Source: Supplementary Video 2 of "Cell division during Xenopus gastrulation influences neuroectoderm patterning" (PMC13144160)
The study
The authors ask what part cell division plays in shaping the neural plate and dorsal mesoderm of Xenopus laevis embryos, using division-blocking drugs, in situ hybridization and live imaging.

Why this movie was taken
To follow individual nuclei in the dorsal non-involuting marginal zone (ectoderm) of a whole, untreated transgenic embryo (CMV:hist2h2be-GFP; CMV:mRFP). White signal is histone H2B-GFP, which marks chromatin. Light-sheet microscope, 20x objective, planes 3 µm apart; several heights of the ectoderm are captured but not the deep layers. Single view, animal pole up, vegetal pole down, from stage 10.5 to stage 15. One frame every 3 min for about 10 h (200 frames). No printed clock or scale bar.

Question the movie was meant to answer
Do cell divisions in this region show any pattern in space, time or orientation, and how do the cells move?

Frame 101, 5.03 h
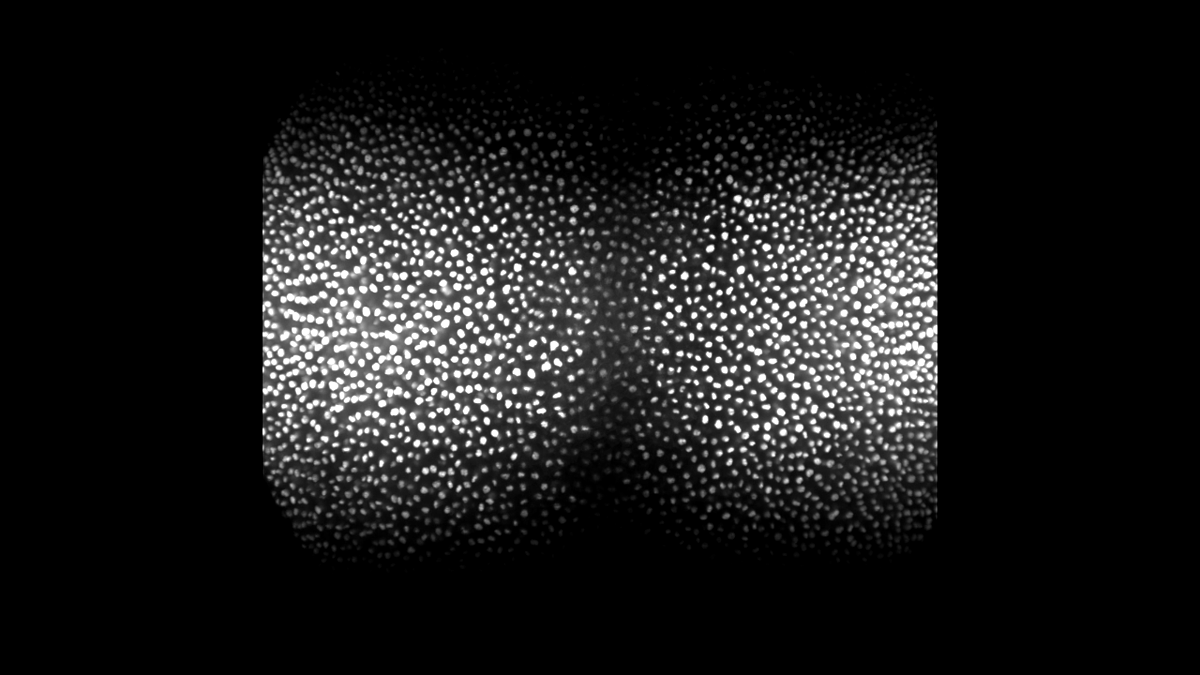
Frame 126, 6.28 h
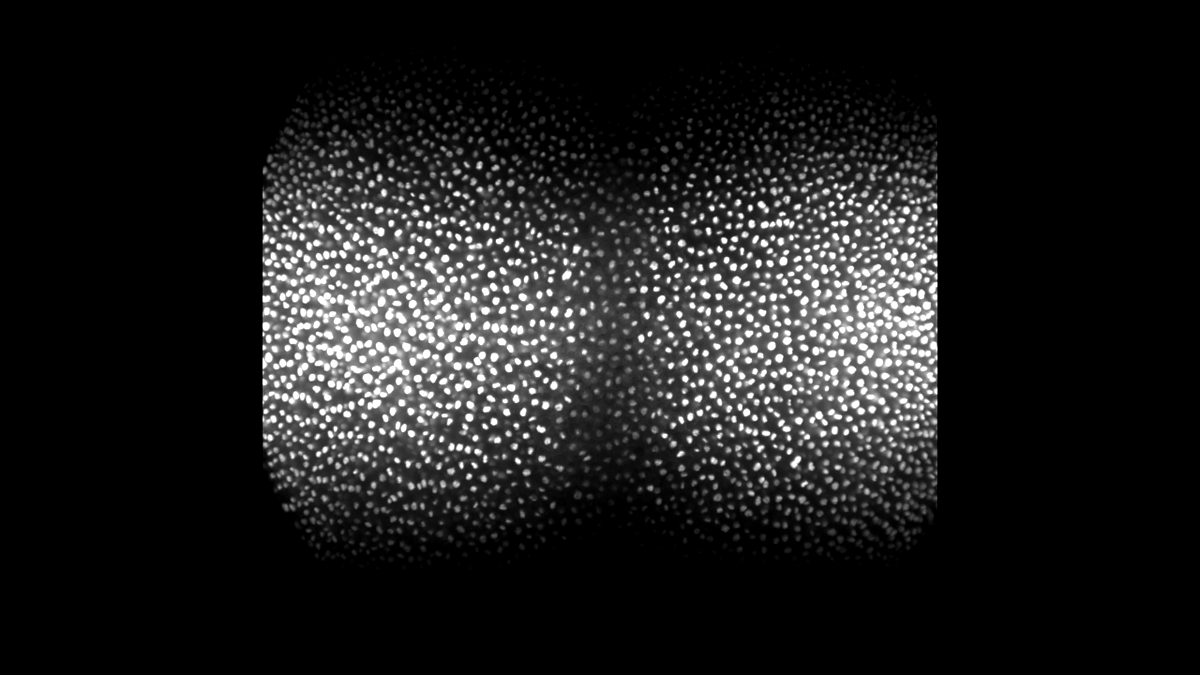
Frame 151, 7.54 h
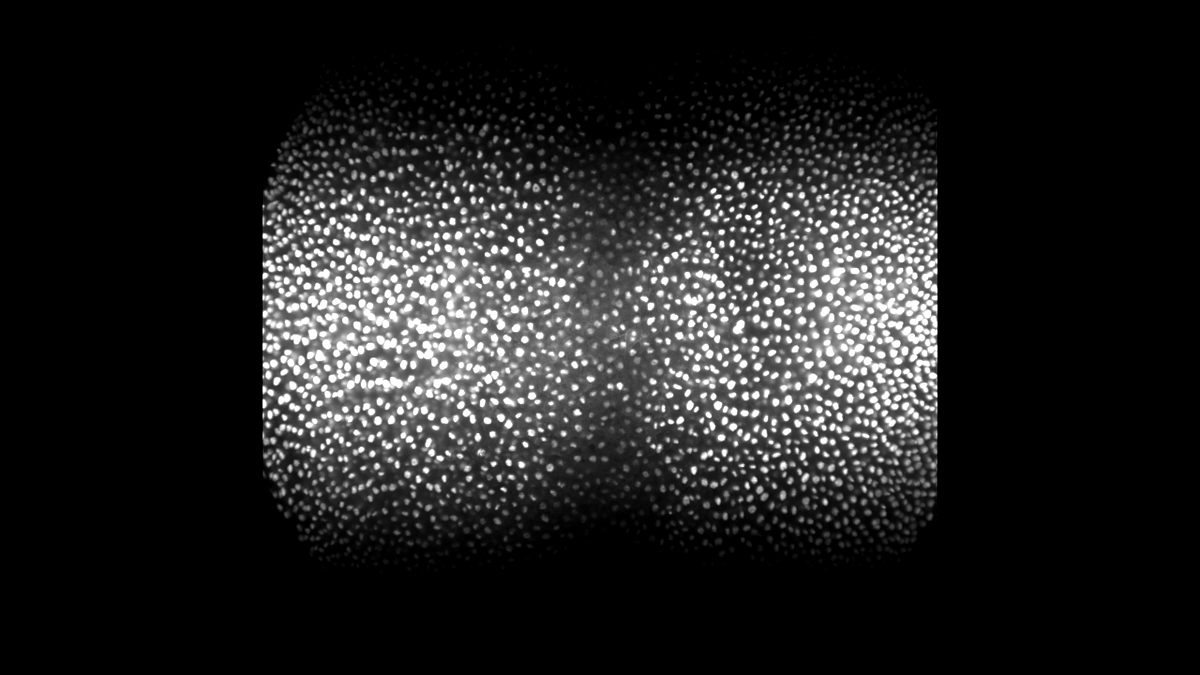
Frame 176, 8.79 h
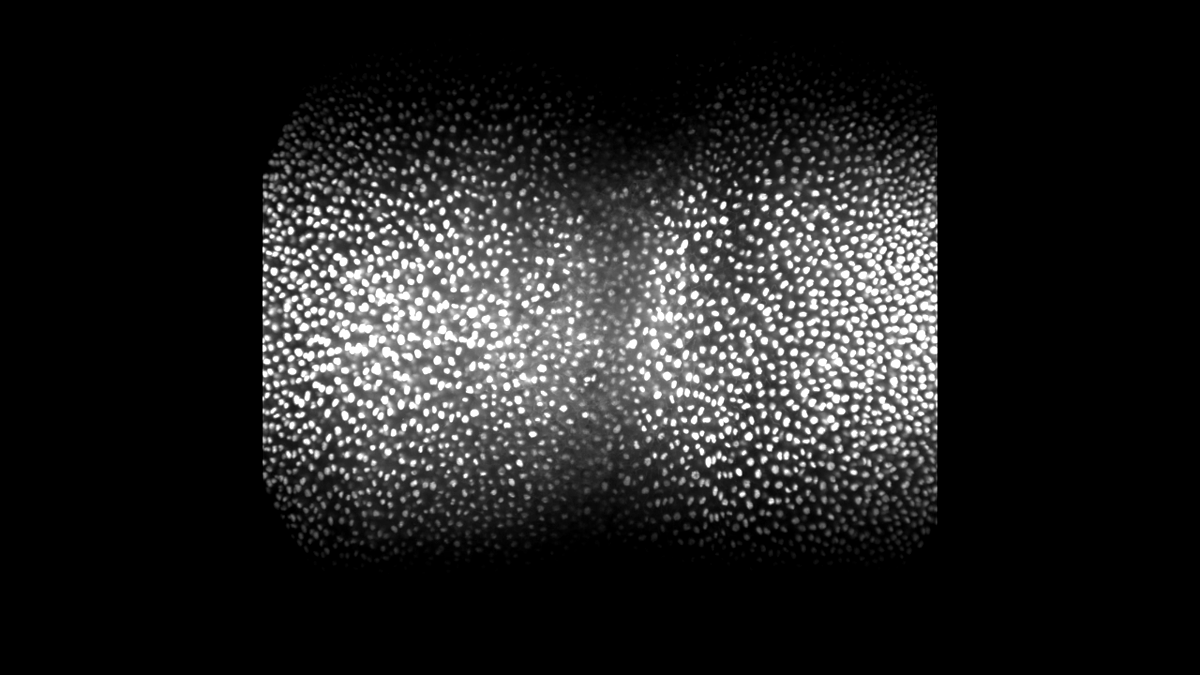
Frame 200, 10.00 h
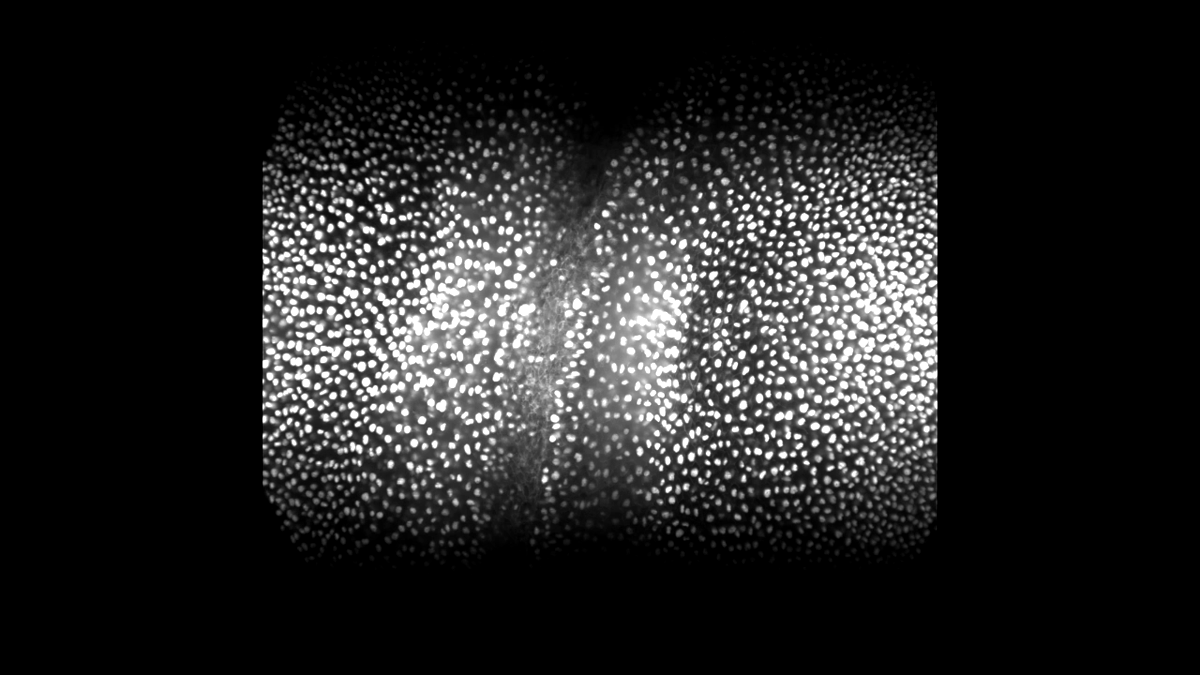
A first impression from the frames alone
Midline loses nuclei and surface as a fine meshwork appears, perhaps vegetal first. The earlier measurements show a midline patch losing about half its surface and more than half its visible nuclei between 8.9 and 10 h. In the close-ups, grainy fine texture is already hinted at in the vegetal midline around 8.8-9.1 h, is broader by 9.4 h, and reaches animally as a web of faint outlines by 9.7-10 h. This suggests a progression in space (low confidence) and an onset earlier than the 9.6 h noted. Apical constriction with basal movement of nuclei is a known route to groove formation and could explain both signs. The outlines in a histone channel could come from unincorporated H2B-GFP, mRFP bleed-through, yolk or pigment.

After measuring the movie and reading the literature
Frog neural midline surface shrinks, hiding nuclei
In the last hour or so of one embryo's movie, a strip along the future spinal midline shrinks to about a third of its surface, most of its nuclei fade from view and a fine net of small cell outlines is left, as expected when cells pinch their outer ends to start the neural groove; whether the tail end leads is not settled, and any lead is minutes.

Two limits first. The movie has one view and no depth, so nuclear sinking and apical constriction cannot be tested directly; and it shows one embryo. The claim that the change starts vegetally came out mixed.

Late in the movie, at about stage 14-15, the neural plate begins to bend. In a midline strip fixed at frame 176, before the net is obvious, 138 of 150 bright nuclei were lost from view by frame 200, and surface fell 66%. Tissue to the right kept 118 of 139. Tissue just left also lost nuclei (112 to 38), so the effect is broader on that side. In the strip later occupied by the net, surface fell 62%, and 13% of 213 followed nuclei stayed bright, against 63% and 80% in the flanks. The fine outlines are plain by eye, and a line score rises at five of five levels. Two of two views of the embryo's other sides lack a bare strip.

Shading is not the main cause: the dark stripe stays near x=600 while the strip moves off it, and background rises in its middle and vegetal parts; the animal end does darken.

The best reading is apical constriction at the medial hinge, with nuclei beneath the narrowed apices. That is inference. Groove tilt could explain part of the lost area. The net's basins (57-80 counted, median 73-101 px2) are fewer and larger than 213 intact apices would give (53 px2), through merging in segmentation or because some cells left the surface. Faint outlines exist earlier off the midline, so the signal need not be newly made; its fluorophore is unknown.

On direction, I first judged all levels simultaneous, but that strip was chosen at the end. Eight overlapping strips fixed at frame 168 all gave an earlier half-area in the vegetal third, by 0.5-5.5 frames over the animal third, yet nuclei halved first vegetally in only three of eight. A lead of minutes in surface is possible; a vegetal-to-animal wave is not shown.

The source paper shows this recording at 10 h with a dark seam and a displacement map, but neither marks nor describes the net. Constricted, axis-elongated cells at the stage-15 medial hinge are published (PMC10733383), as is synchronous onset of constriction (PMC9340557). This is normal groove formation seen through a nuclear marker. Cross-sections of the original stack would settle nuclear depth.

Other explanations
(a) Groove tilt, focus or depth of field without basal nuclear movement: about 12%. It would also reduce projected area; sharp outlines show the surface stays resolved, but z-stacks are needed. (b) Some cells leaving the surface layer: about 8% as main cause. The low basin count (57-80 against 213 nuclei) and oversized basins fit it, though under-segmentation does too. (c) Shading by the central light-sheet stripe: about 3%. The stripe stays near x=600 while the strip ends at x=528-592, and background rises in its middle and vegetal levels (124 to 137, 95 to 115, 53 to 63, frames 176-200); it falls animally (82 to 54), so animal loss may be partly shading. (d) Convergence alone, without loss from view: contradicted, since density falls threefold. Convergence surely adds to the area loss, especially on the left. (e) Compression noise or saturation: about 1%. These rivals overlap and may act together.

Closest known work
Nearest, PMC10733383 (opened): stage-15 Xenopus medial and dorsolateral hinges hold apically constricted cells interspersed with AP-elongated ones. Same place, stage and look; differs in using phalloidin and segmented apices. PMC9340557 (opened): X. laevis live membrane imaging; constriction starts late and at the same time posteriorly and anteriorly. Agrees with the near-synchrony here. PMC9010020 (opened): X. tropicalis; posterior constriction starts very late and runs fast, which does not favour posterior first but could fit stronger final vegetal shrinkage. PMC4528075 (abstract only): mouse median hinge nuclei mainly basal. PMC3839891, PMC5106510 (abstracts only): hinge constriction and wedge shape in Xenopus. LEFT AS NEW: only that a histone movie shows it, and the unsettled minutes-scale vegetal lead in surface loss.

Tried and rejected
High-pass texture scored nuclear edges and missed the visible mesh. A ridge map also responded to dim nuclei. A line score penalising blobs separated midline from flanks. Two scripts gave nothing: a check (error) and a check (no output). My first claim that shrinkage is simultaneous at all levels rested on a strip chosen at frame 200 with equal final segments; forward strips fixed beforehand weakened it and it is withdrawn. A vertical strip suggested a vegetal lead in nuclei too; strips following the oblique midline removed that. My statement that both flanks are hardly affected is narrowed to the right side: tissue just left loses nuclei and surface as well.

